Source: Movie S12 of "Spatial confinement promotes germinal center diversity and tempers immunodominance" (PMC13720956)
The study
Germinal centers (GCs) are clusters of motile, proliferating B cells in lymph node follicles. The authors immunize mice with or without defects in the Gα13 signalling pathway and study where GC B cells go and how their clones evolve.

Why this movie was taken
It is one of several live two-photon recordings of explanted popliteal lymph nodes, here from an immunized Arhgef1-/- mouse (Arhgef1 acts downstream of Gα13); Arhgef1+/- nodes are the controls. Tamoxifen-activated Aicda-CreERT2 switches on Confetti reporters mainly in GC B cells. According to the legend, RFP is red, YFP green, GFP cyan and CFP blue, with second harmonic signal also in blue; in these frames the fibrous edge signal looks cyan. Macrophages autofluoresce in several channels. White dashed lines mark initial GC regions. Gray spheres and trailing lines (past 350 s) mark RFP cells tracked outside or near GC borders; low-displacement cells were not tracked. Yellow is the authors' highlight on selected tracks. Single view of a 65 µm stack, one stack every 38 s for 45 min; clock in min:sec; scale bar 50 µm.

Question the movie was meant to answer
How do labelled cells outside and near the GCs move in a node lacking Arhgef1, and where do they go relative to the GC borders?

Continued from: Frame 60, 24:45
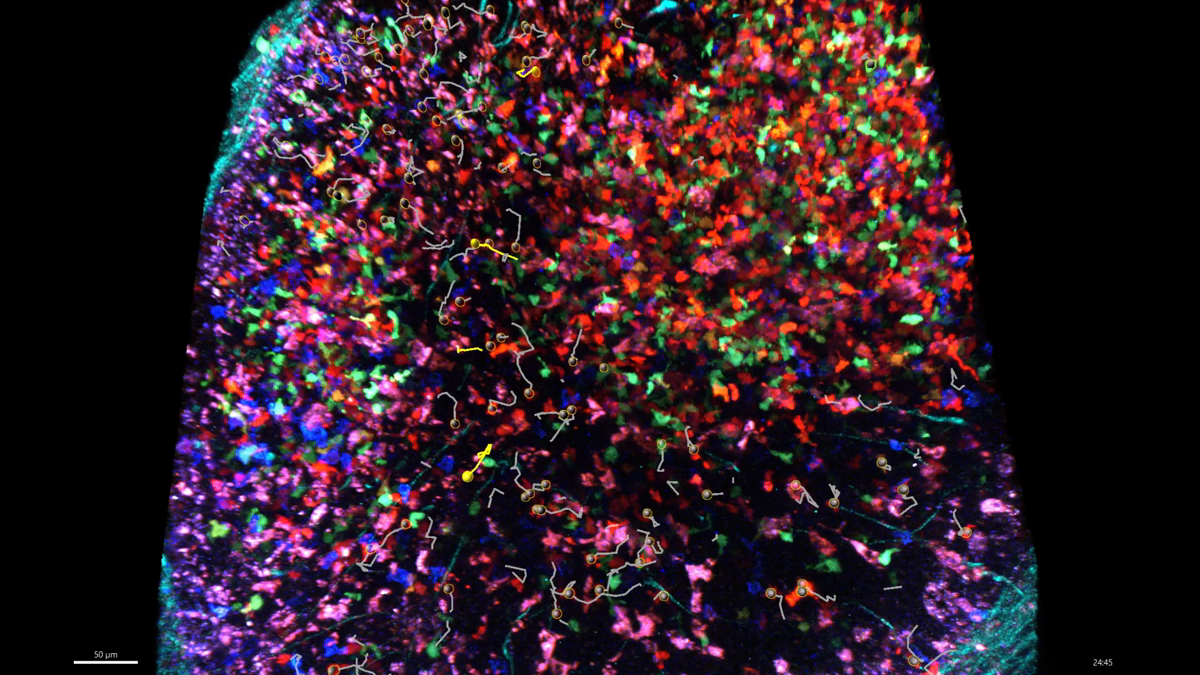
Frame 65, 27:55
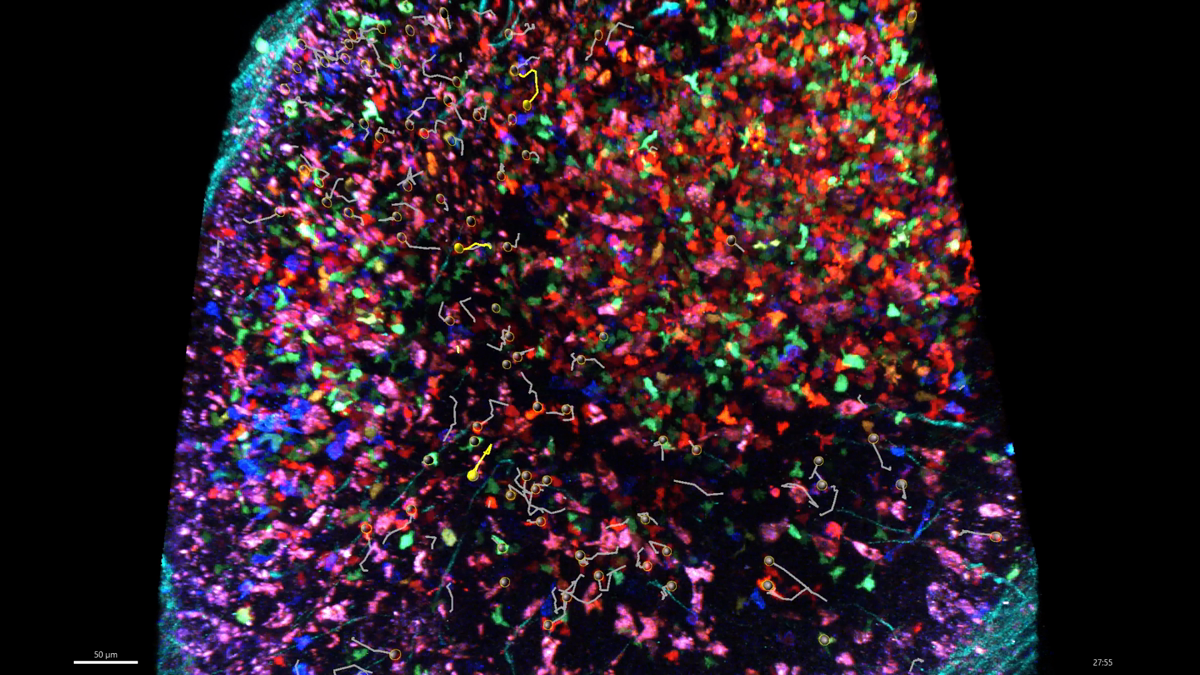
Cells lacking Arhgef1 keep exploring on individual schedules, and the fourth highlighted RFP cell now takes over as the most active of the highlighted cells. It pauses for about half a minute, turns roughly at right angles and nets about 27 µm down the corridor, running along the gap rather than into either GC. This again fits repolarization, though a stromal path could guide it. The third cell gains only about 14 µm toward the capsule-side GC, nearly all in the first two minutes, then stalls. The lower cell, recently fast, shuffles back about 10 µm and returns, ending close to where it began, and the lost upper cell has not been picked up again, so its fate stays unknown.

In the sparse tissue, one cell crawls 20 µm or more back toward the RFP-rich GC's side of the corridor before its marker is lost, while another later runs about 24 µm outward toward the far capsule. Outward travel thus coexists with approach from outside, which weak confinement allows but does not uniquely predict. Both GCs stay dense despite local rearrangement, and no highlighted cell has clearly entered the other GC.

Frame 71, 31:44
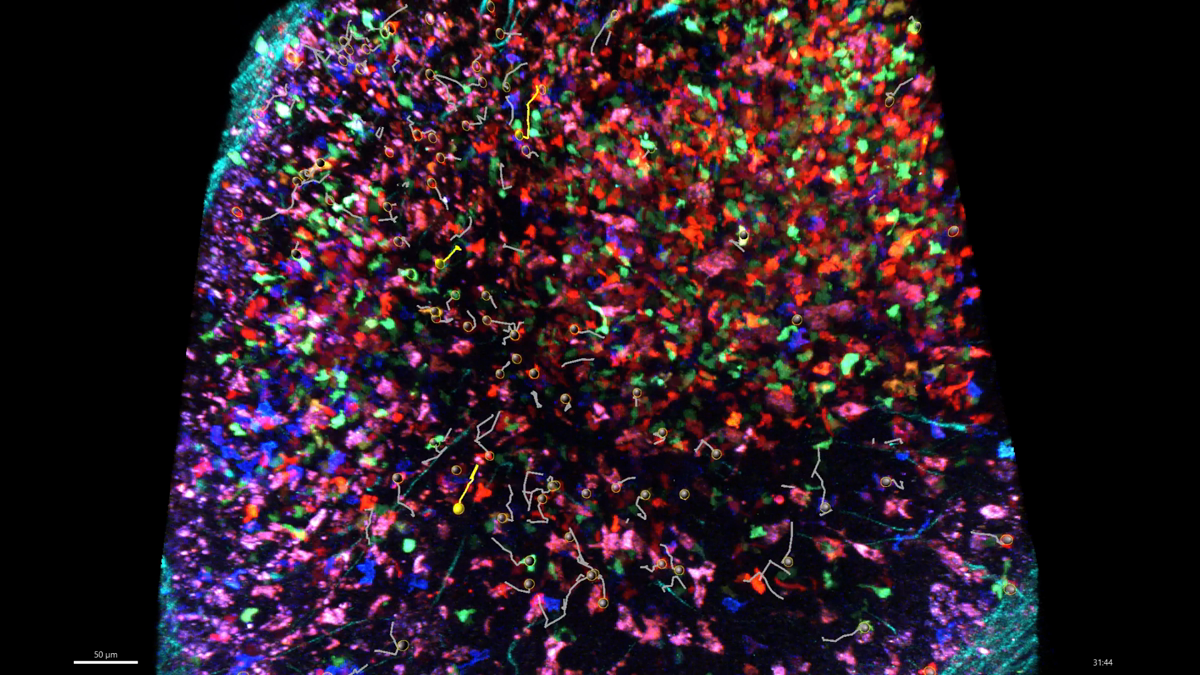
All three highlighted RFP cells are crawling again, so the stalls of the third and lower cells were pauses rather than arrest. The lower cell now runs steadily, netting about 28 µm along nearly its earlier line past the capsule-side GC's lower flank. Such persistence suggests stable polarity, perhaps supported by a stromal path. The fourth cell moves little at first, then completes roughly 26 µm farther down the corridor, and in the last stack turns sharply toward the capsule-side GC. The third hesitates before bending diagonally about 17 µm to that GC's initial border in projection. Having started inside the RFP-rich GC's outline, it has now spanned the corridor, though its loose border and overlap in depth leave entry unproven.

Beyond the RFP-rich GC's lower margin, one cell's trail extends about 45-50 µm into sparse tissue, while a cell below the corridor appears to crawl a similar distance back toward it. Without Arhgef1, long excursions thus continue in both directions, which favours roaming with occasional crossing over organized exit. Inside the RFP-rich GC, cells change shape and rearrange, yet both clusters remain dense. Whether this roaming exceeds normal still depends on the control.

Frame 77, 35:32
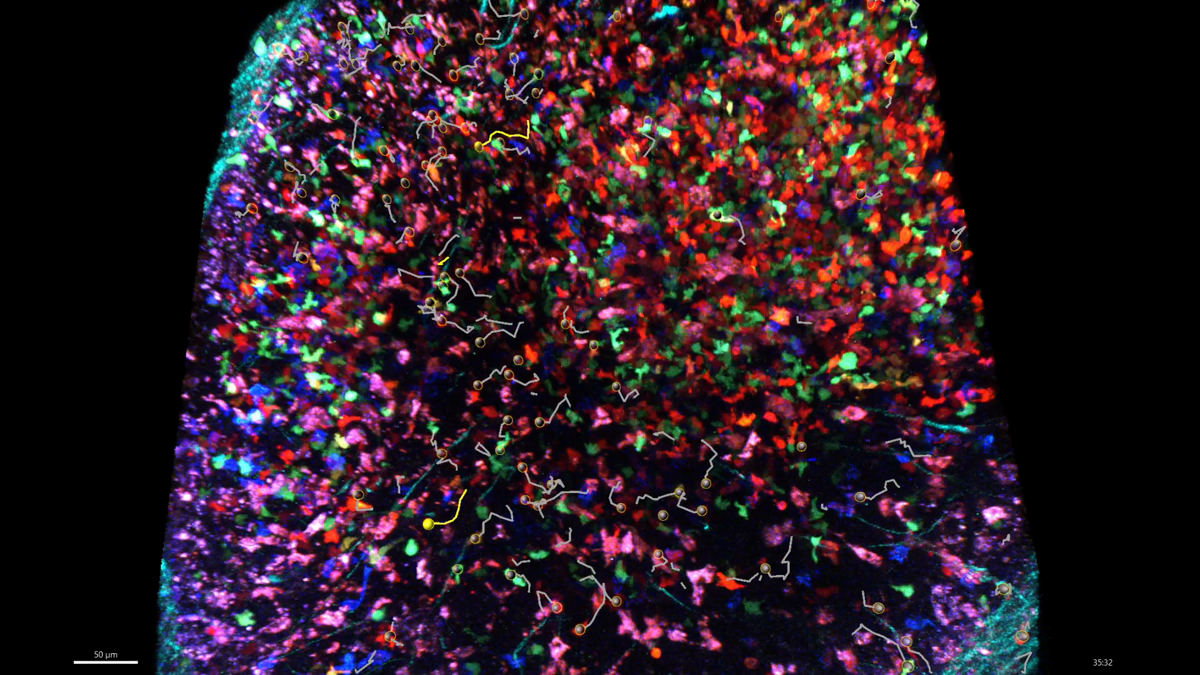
Near the capsule-side GC, the cells lacking Arhgef1 again change course, and the fourth highlighted RFP cell comes close to a transfer. Having just turned off its run down the corridor, it crawls about 33 µm toward that GC, most of it after the first minute. It now lies among the labelled cells of the GC's loose fringe, about 10 µm short of the initial border, which is an approach rather than proven entry. Its origin in the other GC was never seen.

The lower cell finishes its earlier line, turns the same way, nets about 27 µm overall, then slows. The third cell stops at the capsule-side GC's border and its marker then disappears, so whether it entered is unknown.

Several other corridor trails also lean toward the capsule-side GC, so a weak chemokine or stromal bias becomes plausible again. Outward trails in the sparse tissue argue against a node-wide cue. One tracked cell crosses about 26 µm over the RFP-rich GC in projection, though it may lie above or below it. Both GCs stay dense, and only the control can show whether such roaming is excessive.

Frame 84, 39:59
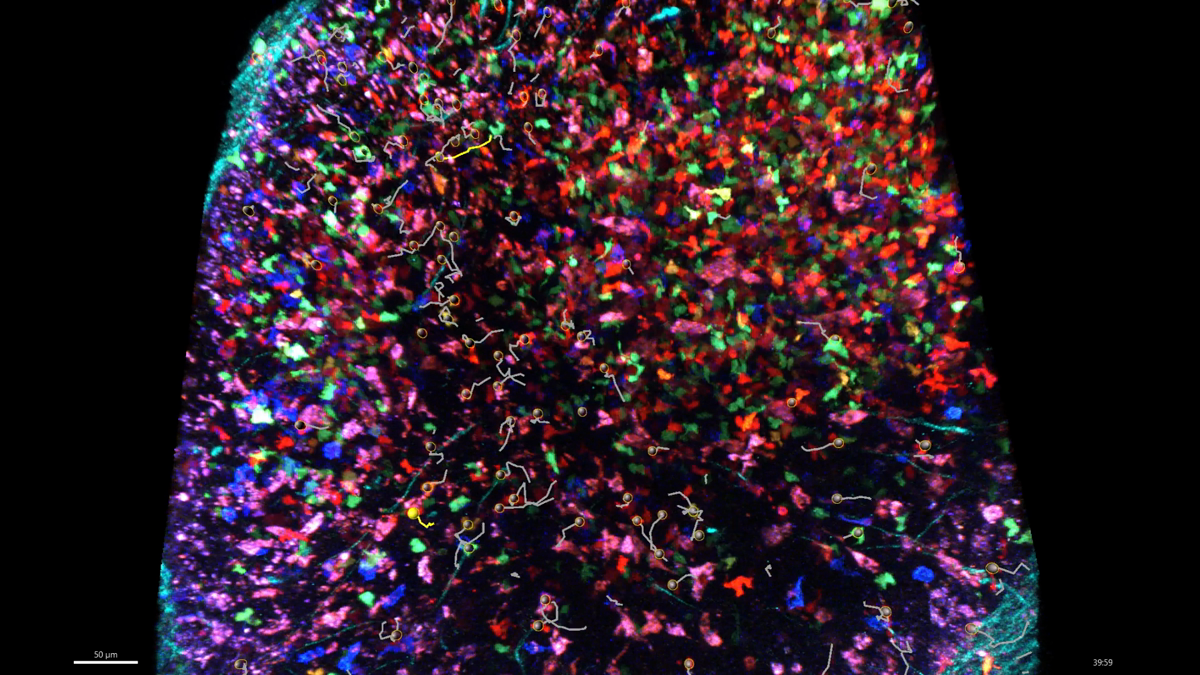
The fourth highlighted RFP cell crosses the initial outline of the capsule-side GC and ends about 20 µm inside it in projection, which makes it the best candidate for entry so far. It nets roughly 28 µm, most of it in the first two and a half minutes. Holding nearly the same heading suggests stable polarity, perhaps aided by a chemokine or stromal path. The tissue's slow drift since the start is too small and in the wrong direction to carry it there, but loose labelling and overlap in depth still leave entry unproven, and its origin remains unseen. The lower cell creeps about 15 µm, hooks slightly and reaches that GC's initial border, so nothing drives both at one pace.

Below the RFP-rich GC, two tracked cells move in opposite directions, one about 30 µm along the margin and the other about 25 µm toward the corridor, which again argues against organized exit. Over that GC in projection, another cell runs briefly and then slowly bends toward the lower margin, without clearly leaving. Without Arhgef1, roaming near the borders continues while both GCs stay dense.

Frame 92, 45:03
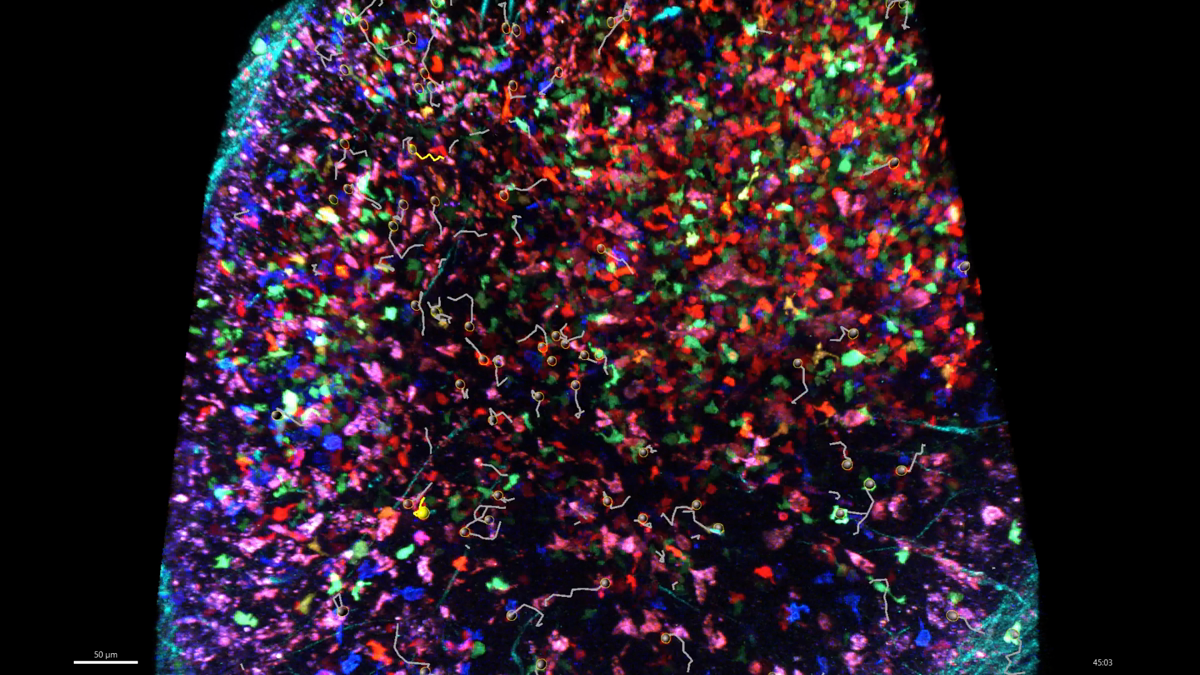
The fourth highlighted RFP cell loses its earlier pace but keeps its direction. It zigzags about 21 µm farther among the capsule-side GC's labelled cells in five minutes and ends about 40 µm inside that GC's corridor-side outline in projection, so the stable polarity I suggested now looks less steady. Entry is likely but unproven, given the loose border and overlap in depth. The lower cell swings back along that GC's border and ends within about 10 µm of its start, probably a local search or brief contacts.

At the RFP-rich GC's lower margin, one tracked cell crawls about 30 µm inward, while another nearby edges about 18 µm outward. The cell that had been bending toward this margin turns back instead. In the sparse tissue, another trail runs about 50 µm.

After 45 minutes without Arhgef1, cells roam both toward and away from both GCs, yet both clusters persist. Other retention cues or local proliferation may maintain them, and slow loss could escape so short a recording. Control nodes filmed for the same study show far fewer tracked cells outside their GCs, so excess roaming is supported, though few nodes are compared.

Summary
GC B cells crawl by amoeboid migration. In other work, S1PR2-Gα13-Arhgef1 signalling activates Rho, restraining migration and helping confine the cells (Gα13 and ARHGEF1: PMC11362015). This node lacks Arhgef1, yet both GCs begin and end as recognizable clusters, with RFP cells already outside them at 0:00. Two highlighted cells start just inside the RFP-rich GC's initial border and are in the corridor by 8:53. They advance in bursts, with pauses and sharp turns on separate schedules. The upper is lost by 24:45, about 12 µm short of the opposite border. The lower ends at 45:03 about 150 µm from its start, at the capsule-side GC's initial border in projection. A third leaves the RFP-rich fringe by 20:57 and reaches the opposite border by 31:44 before being lost. A fourth runs down the corridor from 24:45, turns at about 31:44 and ends about 40 µm inside the capsule-side outline in projection. Others crawl into sparse tissue or back toward the RFP-rich GC. The tissue itself drifts about 9-22 µm along the corridor, too little to explain these crossings. RFP signal fades in both GCs, but as much in a control node, so fading is not evidence of emptying.

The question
The movie answers much of it. Tracked cells move actively with pauses and turns. Some leave the RFP-rich GC's border (0:00 to 8:53; 18:24 to 24:45) and cross the corridor. Two highlighted cells reach the capsule-side border (31:44; 39:59 to 45:03), and the fourth, first tracked near the RFP-rich border, lies inside the other outline (39:59 to 45:03). Transfer is therefore probable for it, though projection, loose borders and its unseen origin prevent proof. In a companion Arhgef1-/- movie, the authors use the same highlight for cells scored as crossing GCs, so it probably means that here. Traffic also runs outward and inward (24:45, 45:03). Two control nodes show about 7-18 track trails at a time and no highlighted crossings, against about 50-65 trails here. A second Arhgef1-/- node shows only about 13-25, so nodes vary. This supports excess roaming without Arhgef1, but few nodes and selective tracking limit it.

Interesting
First, the two GCs differ in lineage mix at 0:00 despite roaming between them. Exchange may be rare, recent or followed by poor expansion. I have low confidence, since 45 minutes cannot show mixing and colours are not clones. Photoconverting one GC and sequencing antibody genes from both days later would test it.

Second, tracked cells pause, turn at roughly right angles and run, mostly independently (12:03, 15:14, 27:55). This could be repolarization or stromal guidance. The pattern is clear but its cause is not. Labelling stroma and polarity markers, then comparing turning with control nodes, would separate these.

Third, RFP cells gather around a large stationary RFP cell in the corridor (8:53). Some tracked ones drift off, but by 15:14 another bright RFP cell has joined it in an irregular cluster that lasts several more minutes. It could be a plasmablast, a macrophage containing RFP material, or a coincidental neighbour. I have low confidence because depth overlap could mimic contact. Plasmablast and macrophage reporters, with distances measured in three dimensions against randomized tracks, would test attraction.

